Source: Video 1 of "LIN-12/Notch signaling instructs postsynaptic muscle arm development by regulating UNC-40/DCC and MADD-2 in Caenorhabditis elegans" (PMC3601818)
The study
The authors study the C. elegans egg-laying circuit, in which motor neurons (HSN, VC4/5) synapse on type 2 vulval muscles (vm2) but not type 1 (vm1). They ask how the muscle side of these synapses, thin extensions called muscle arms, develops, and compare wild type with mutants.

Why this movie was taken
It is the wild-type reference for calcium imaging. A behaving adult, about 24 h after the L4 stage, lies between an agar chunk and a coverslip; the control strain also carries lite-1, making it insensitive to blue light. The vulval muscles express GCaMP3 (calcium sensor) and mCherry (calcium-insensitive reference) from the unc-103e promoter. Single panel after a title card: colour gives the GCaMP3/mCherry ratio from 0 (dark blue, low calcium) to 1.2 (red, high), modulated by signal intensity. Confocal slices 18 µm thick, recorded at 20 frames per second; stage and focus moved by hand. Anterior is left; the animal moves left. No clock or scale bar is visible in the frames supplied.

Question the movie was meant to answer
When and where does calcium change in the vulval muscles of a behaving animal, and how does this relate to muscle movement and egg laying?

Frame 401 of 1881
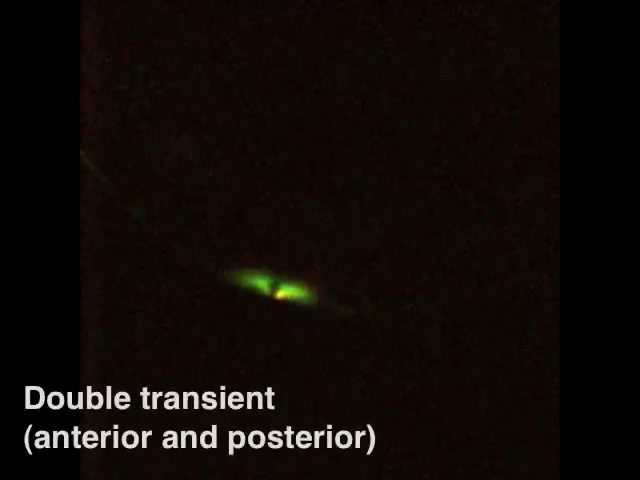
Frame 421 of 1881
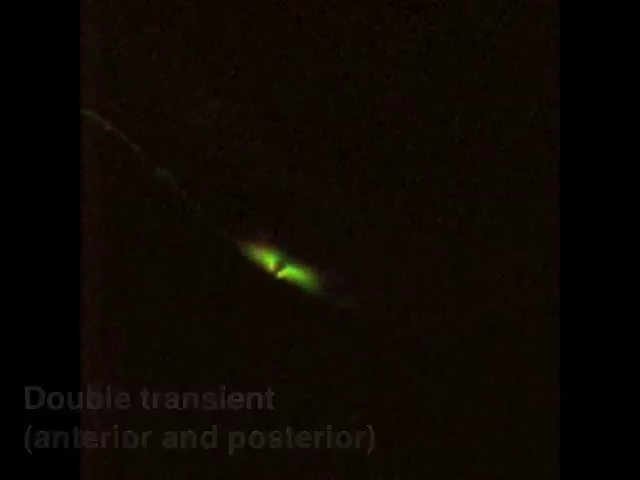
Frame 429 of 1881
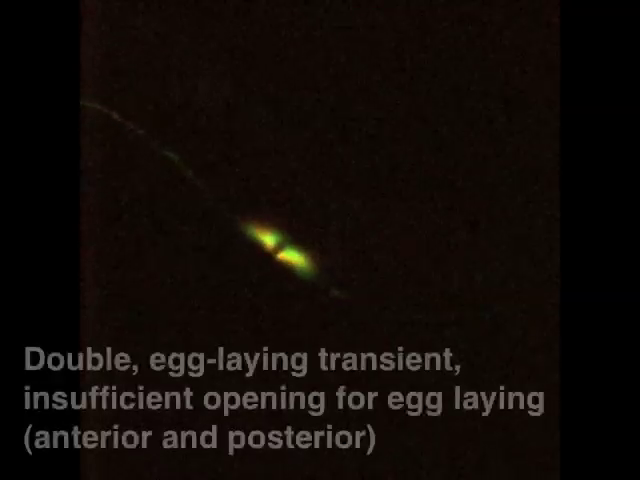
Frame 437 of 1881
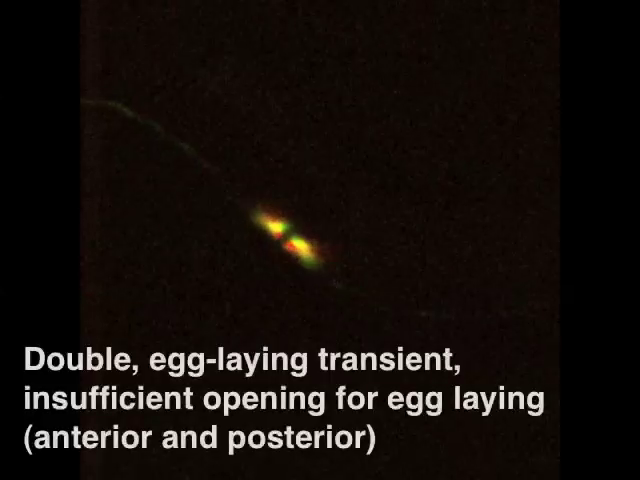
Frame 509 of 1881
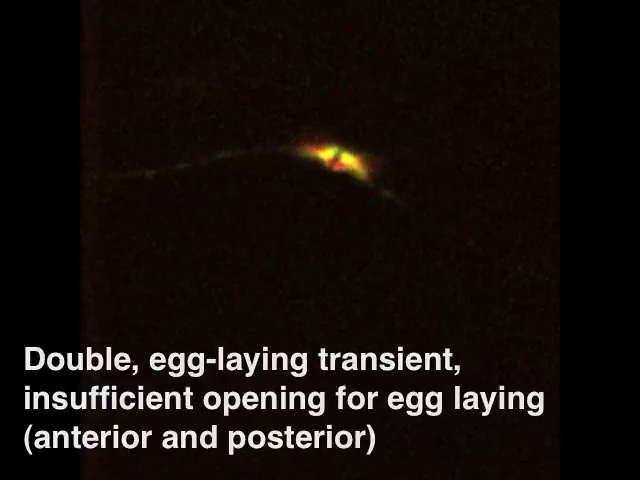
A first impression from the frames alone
Calcium rises tend to start as the vulva leaves a flat, elongated posture; the long quiet period may lack that posture. Seen: joint rises start or build when the muscle pair lies nearly flat and long (401, 605, 1517, 1657). They peak on the steep part of the swing (484, 699, 1558, 1719) and decay near the crest (538, 806, 1773). The final weak anterior rise also follows a flat, long posture (1827). In the sampled frames of the quiet period (806 to 1182) the pair is at the crest or on the steep flank and looks shorter, and the flat posture does not appear. My notes said that similar bends passed without activity, but those bends may not have been equivalent. Inference: stretch of the ventral wall or vulval muscles, or locomotor input at that phase, may be a permissive trigger, so missing posture could explain the silence without loss of HSN/VC drive. Established: vulval muscle transients are phased with body bends in other work (PMC5142809). Counterexample: the flat posture at 162 is followed by a rise only at about 245, and only in the posterior group.

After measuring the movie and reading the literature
Vulval muscle calcium follows the body bend
In this one crawling worm most calcium rises in the egg-laying muscles (8 of 12) began while the vulva was nearly straight, which fits earlier work; that posture also occurred in the long quiet spell without a full rise, so its absence cannot by itself explain the silence.

The cause proposed by the first reader, stretch or locomotor input at one posture, cannot be tested here: no neuron was recorded and no bend was imposed. What can be tested is timing, and the result is mixed.

The vulval muscles are carried through each body bend. I tracked muscle length, the bend of the faint ventral line and the colour of both muscle groups in every decoded frame. Ventral is down, so the flat phase is ventral relaxation. At the 20% threshold, 8 of 12 rises began at bend of 15 degrees or less, a posture held in 37% of frames. With muscles counted separately this beats circular shifts (p=0.014), and calcium slope falls with bend (r=-0.33). But merged into 7 body-bend episodes, the first rises no longer differ from chance (p=0.14), while the last do (p=0.005), and higher thresholds restore the effect (p=0.014). Four rises, including the posterior one at 237, began off that posture. Peaks had no detectable preferred bend. Neither mutant movie shows the effect significantly, and one could not be tracked.

The quiet half is only partly right. Flat posture occupied 12.6% of frames 800-1500, against 39% before and 48% after. Yet from 1221 to 1285 the muscles were as long and straight as at the onsets of 597 and 1637, and the ratio rose about 0.03 rather than 0.5. Frames 153-221 were flat with no anterior rise. Size of rise was not significantly related to posture (11 peaks, p=0.13 and 0.31).

The best account is the published one: locomotion biases the moment, excitability sets the response. The 2016 eLife study pools several animals, finds egg-laying muscle transients starting after ventral relaxation, proposes VA/VB drive, and attributes silent bends to low excitability. My data agree with it but add little. Contraction explains the long shape at peaks, but the line outside the muscles shows the onset tendency too.

The source paper plots this recording in Fig. 2E, quiet gap included; in what I read and viewed it does not relate it to posture.

One residue remains. During the gap the worm shuttled over one ventral bend, and 2 of 5 backward excursions, the two that lengthened the muscles most, were followed by double transients. Two others reached a similar bend without one, and the burst decayed before the first reversal. In one animal this is a hypothesis only, testable in the authors' 6-minute recordings of 11 or 12 animals per genotype.

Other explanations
(a) Missing posture alone explains the silence. For: flat posture 3-4 times scarcer in the gap; the two shallowest unbendings (893, 1161, minimum bend ~20) gave at most 0.02. Against: 1221-1285 reached onset posture with ~0.03; 153-221 gave no anterior rise; no significant graded relation. About 8% as sole cause; as a contributor, about 40%.
(b) Stretch of ventral wall or muscle is the trigger. For: long at onset; acute injection reported to activate the circuit (Medrano and Collins 2023, known only as cited in PMC12633729). Against: posture, motor input and HSN/VC drive are inseparable here; 153-221 was long for ~2 s without immediate effect. The needed test (imposed bends with and without HSN/VC or VA7/VB6) cannot be run. About 10%.
(c) Length is a consequence of contraction. True at the peaks; but the line outside the muscles shows the onset tendency too. About 5%.
(d) No real onset bias, chance from about 7 episodes in one animal. For: p=0.14-0.18 for first onset at low thresholds. Against: p=0.014 at higher thresholds, slope-bend correlation, and pooled published data. About 10% for this movie.
(e) Motion, focus or display artefact: ratio colour cancels much of it and Fig. 2E plots the same transients. About 3%.
Rivals overlap, so these do not add to one.

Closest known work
PMC5142809 (Collins et al. 2016, passages opened): nearest. Same: near-identical preparation and muscles; transients phased with body bends, egg-laying transients beginning after greatest ventral relaxation; silent bends ascribed to low excitability. Differs: assigns phase to peaks, pools animals, and in the passages read does not ask whether a quiet gap lacks the permissive posture. Left as new: only that question, answered weakly from one animal. The original phasing (Collins and Koelle 2013) was searched for, not found, and is known only as cited.
PMC10081309 (passages opened): wild-type egg laying accompanied by increased forward movement; no vulval posture in those passages.
PMC12633729 (passages opened): pressure and stretch, citing Medrano and Collins 2023, which two more searches did not find; concerns internal filling, not body bends.

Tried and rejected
Bend between the muscles' own axes: dropped, since muscles change shape in contraction. Shape-matching velocity: ambiguous near straight posture, contradicting frames at 1461-1493. Length against ratio: broad maximum r=0.41 at 32-48 frames lag, confounded by contraction; within the quiet period, L with ratio p=0.23 and with slope p=0.055. Onset thresholds 10-50% and episode merging: the bias weakens at low thresholds with first onsets. Larger-rise-only sets were not used as the headline because at 35% and 50% they drop P237, the main exception. Automatic onsets in Video 2 unreliable. A check failed and was rerun as 13.

